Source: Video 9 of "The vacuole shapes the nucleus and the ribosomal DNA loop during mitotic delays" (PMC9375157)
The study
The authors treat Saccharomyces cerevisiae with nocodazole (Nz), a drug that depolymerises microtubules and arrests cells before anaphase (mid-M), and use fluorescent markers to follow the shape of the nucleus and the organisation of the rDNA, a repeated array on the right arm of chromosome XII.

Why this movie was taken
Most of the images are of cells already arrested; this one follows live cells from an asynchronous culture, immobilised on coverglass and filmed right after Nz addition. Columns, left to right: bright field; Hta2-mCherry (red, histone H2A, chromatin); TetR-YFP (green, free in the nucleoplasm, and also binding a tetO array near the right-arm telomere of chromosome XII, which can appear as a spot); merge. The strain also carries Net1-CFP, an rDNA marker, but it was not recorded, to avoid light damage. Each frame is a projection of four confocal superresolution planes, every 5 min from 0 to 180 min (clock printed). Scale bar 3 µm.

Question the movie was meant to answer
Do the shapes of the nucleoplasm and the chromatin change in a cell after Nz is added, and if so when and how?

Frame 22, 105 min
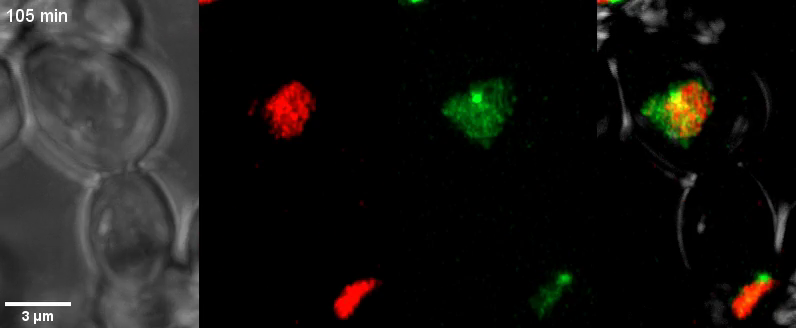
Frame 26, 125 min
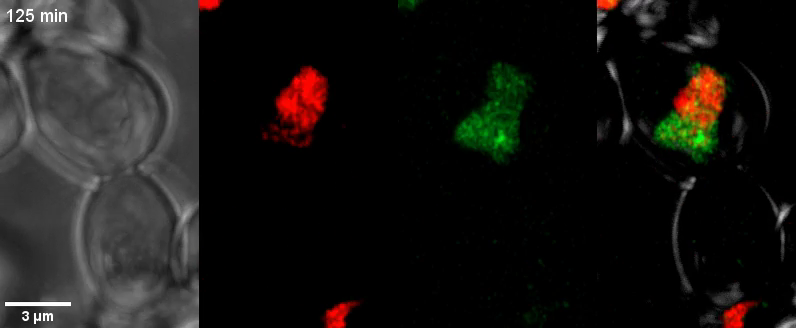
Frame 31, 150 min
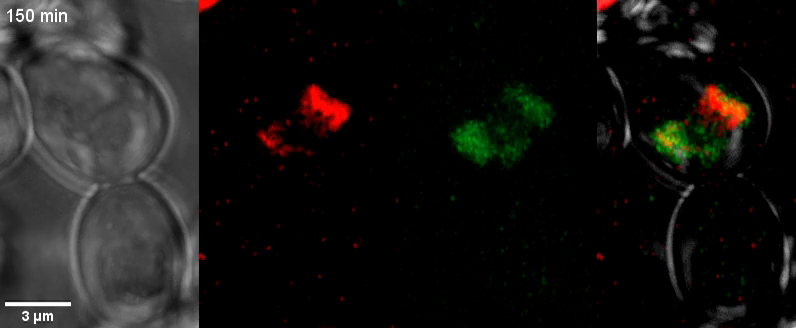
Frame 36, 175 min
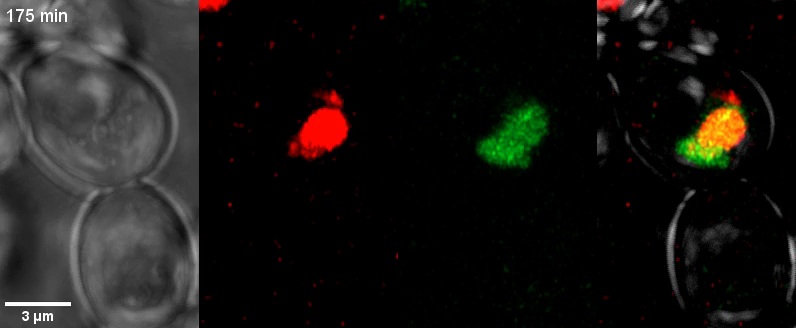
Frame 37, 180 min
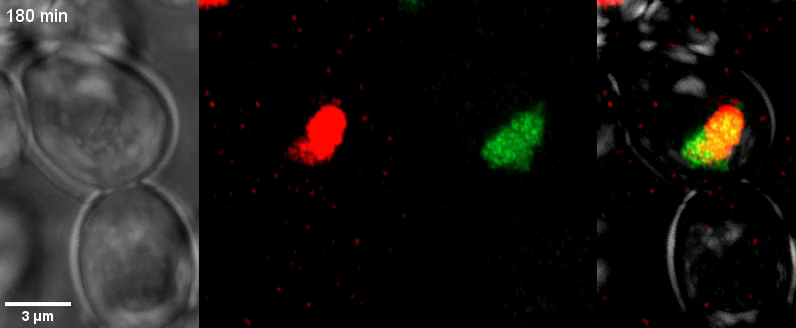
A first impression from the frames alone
The undivided nucleus wraps as an arc, then nearly a ring, around a non-nuclear space that is probably the vacuole. Seen: the TetR arc is open on one flank at 135-140 min and on the opposite flank at 155-160. At 165 min weak TetR links both arms around a small dim centre, and by 170 it is mostly filled. A rounded bright-field outline lies in the gap at 140, and a small bright-field feature lies in the dim centre at 165. Known: pre-anaphase arrested nuclei can be toroidal around vacuoles (PMC10298490). Inference: one cup or ring seen from changing angles explains the switch of open side more simply than a rod unbending and bending the other way. The space between chromatin masses would then be cytoplasmic, not nuclear.

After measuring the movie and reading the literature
Arrested yeast nucleus curls around probable vacuole
In one drug-arrested yeast cell the nucleus bends into an arc, and in a few frames almost a ring, around a space that is probably a vacuole, which is the main result the source paper already reports for such cells.

Two things the claim needs cannot be tested here: what fills the gap, and whether the nucleus has a true hole. This movie has no vacuole or membrane label, and its four planes are merged.

What is seen, in one cell, is a real change of shape. The nucleoplasm is compact up to 105 min (solidity 0.92-0.97), strongly bent at 135-140 (0.53-0.58) and 155-160 (0.66-0.68), and compact again by 175-180. The main concavity faces right at 140 and up-left at 155-160. The smaller cell leaves the frame and cannot be scored.

The ring is weak. The hole at 165 min appears at one threshold only (0.50 µm²), and the weakest part of the rim is as dim as the centre. Both channels dim together at 120, 135 and 140 min, so depth contributes to the first open side. My hole detector found holes in only one of three known doughnut nuclei with any consistency, so it cannot rule a ring out either.

The bright-field evidence is mixed. A round body between the arms is almost free of nuclear signal at 140. At 145 the same outline holds as much histone signal as the average bright nucleus, and at 150 about a third. A cup floor lying over a vacuole would do this; so would a nucleus that had simply moved there.

Other movies support the general picture, not the switch. Nuclei in depth stacks bend round a membrane-bounded space in Video 6 (3 of 3) and Video 8 (2 of 2). A faint chromatin ring appears in one cell of Video 7. In Video 10, the one with a vacuole label, the nucleus sits beside moving vacuoles without a stable ring.

The paper already makes the general claim: doughnut nuclei around a non-nuclear space holding vacuoles, often with a thin envelope cup (16 of 20). Figure 1C shows that turning one loop changes its apparent form, and Figures 7 and S8 test vacuole mutants. The group's review repeats the picture.

What is left is the side switch and recompaction in one cell, absent from the Video 9 legend. A turning cup (about 45%) is only modestly favoured over real remoulding (about 35%). Light may have driven the recompaction: 148 exposures against a stated limit of 150. Low interest: the biology is published and the remainder rests on one cell.

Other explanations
1. Real reshaping, a rod unbending and re-bending or being remoulded as vacuoles move (about 35%). For: in V10 vacuoles divide and regroup between 5-min frames with the nucleus beside them. The movie cannot separate this from rotation: no z.
2. Focus or depth as the whole cause of the side switch (about 15%); a contributor at 135-140. Against: arc at 155-160 in good signal.
3. Gap is nucleolus or TetR-excluding nucleoplasm (under 10%). Against: in equivalent nuclei the paper found no Nop1, RNA or DNA in the space and membrane around it. Untested in this cell.
4. Light effect on the late compaction at 170-180 (possible, untested). 37 times x 4 planes = 148 exposures against the stated limit of 150; authors call the loop photosensitive and saw contraction while filming.

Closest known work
PMC9375157 (source, opened) is nearest: same nuclei, same space, vacuole identity, ring and cup geometry, and view-angle effects. Left over: the timing of a side switch and recompaction in one cell. PMC10298490 (opened): same group's review, toroidal nuclei with the vacuole in the space and a ladle holding vacuoles; passages read give no time course of a switch. Searches found nothing closer; PMC5201014 and PMC2222239 seen as abstracts only.

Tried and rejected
Hole detector on V6 as positive control: closed holes in the middle nucleus (9-144 px) but almost none in the top and bottom ones, although V6 shows doughnuts by eye; the fixed windows and multi-piece masks make it insensitive, so absence of a hole means little. Automatic gap-centre search: jumped to outer concavities, so only the 165 min values and intensity sums are used. Concavity tracking in V10 and V7: solidity mostly 0.8-0.97 and offsets too small or jumpy to score a switch. Bright-field vacuole at 165: only granules.

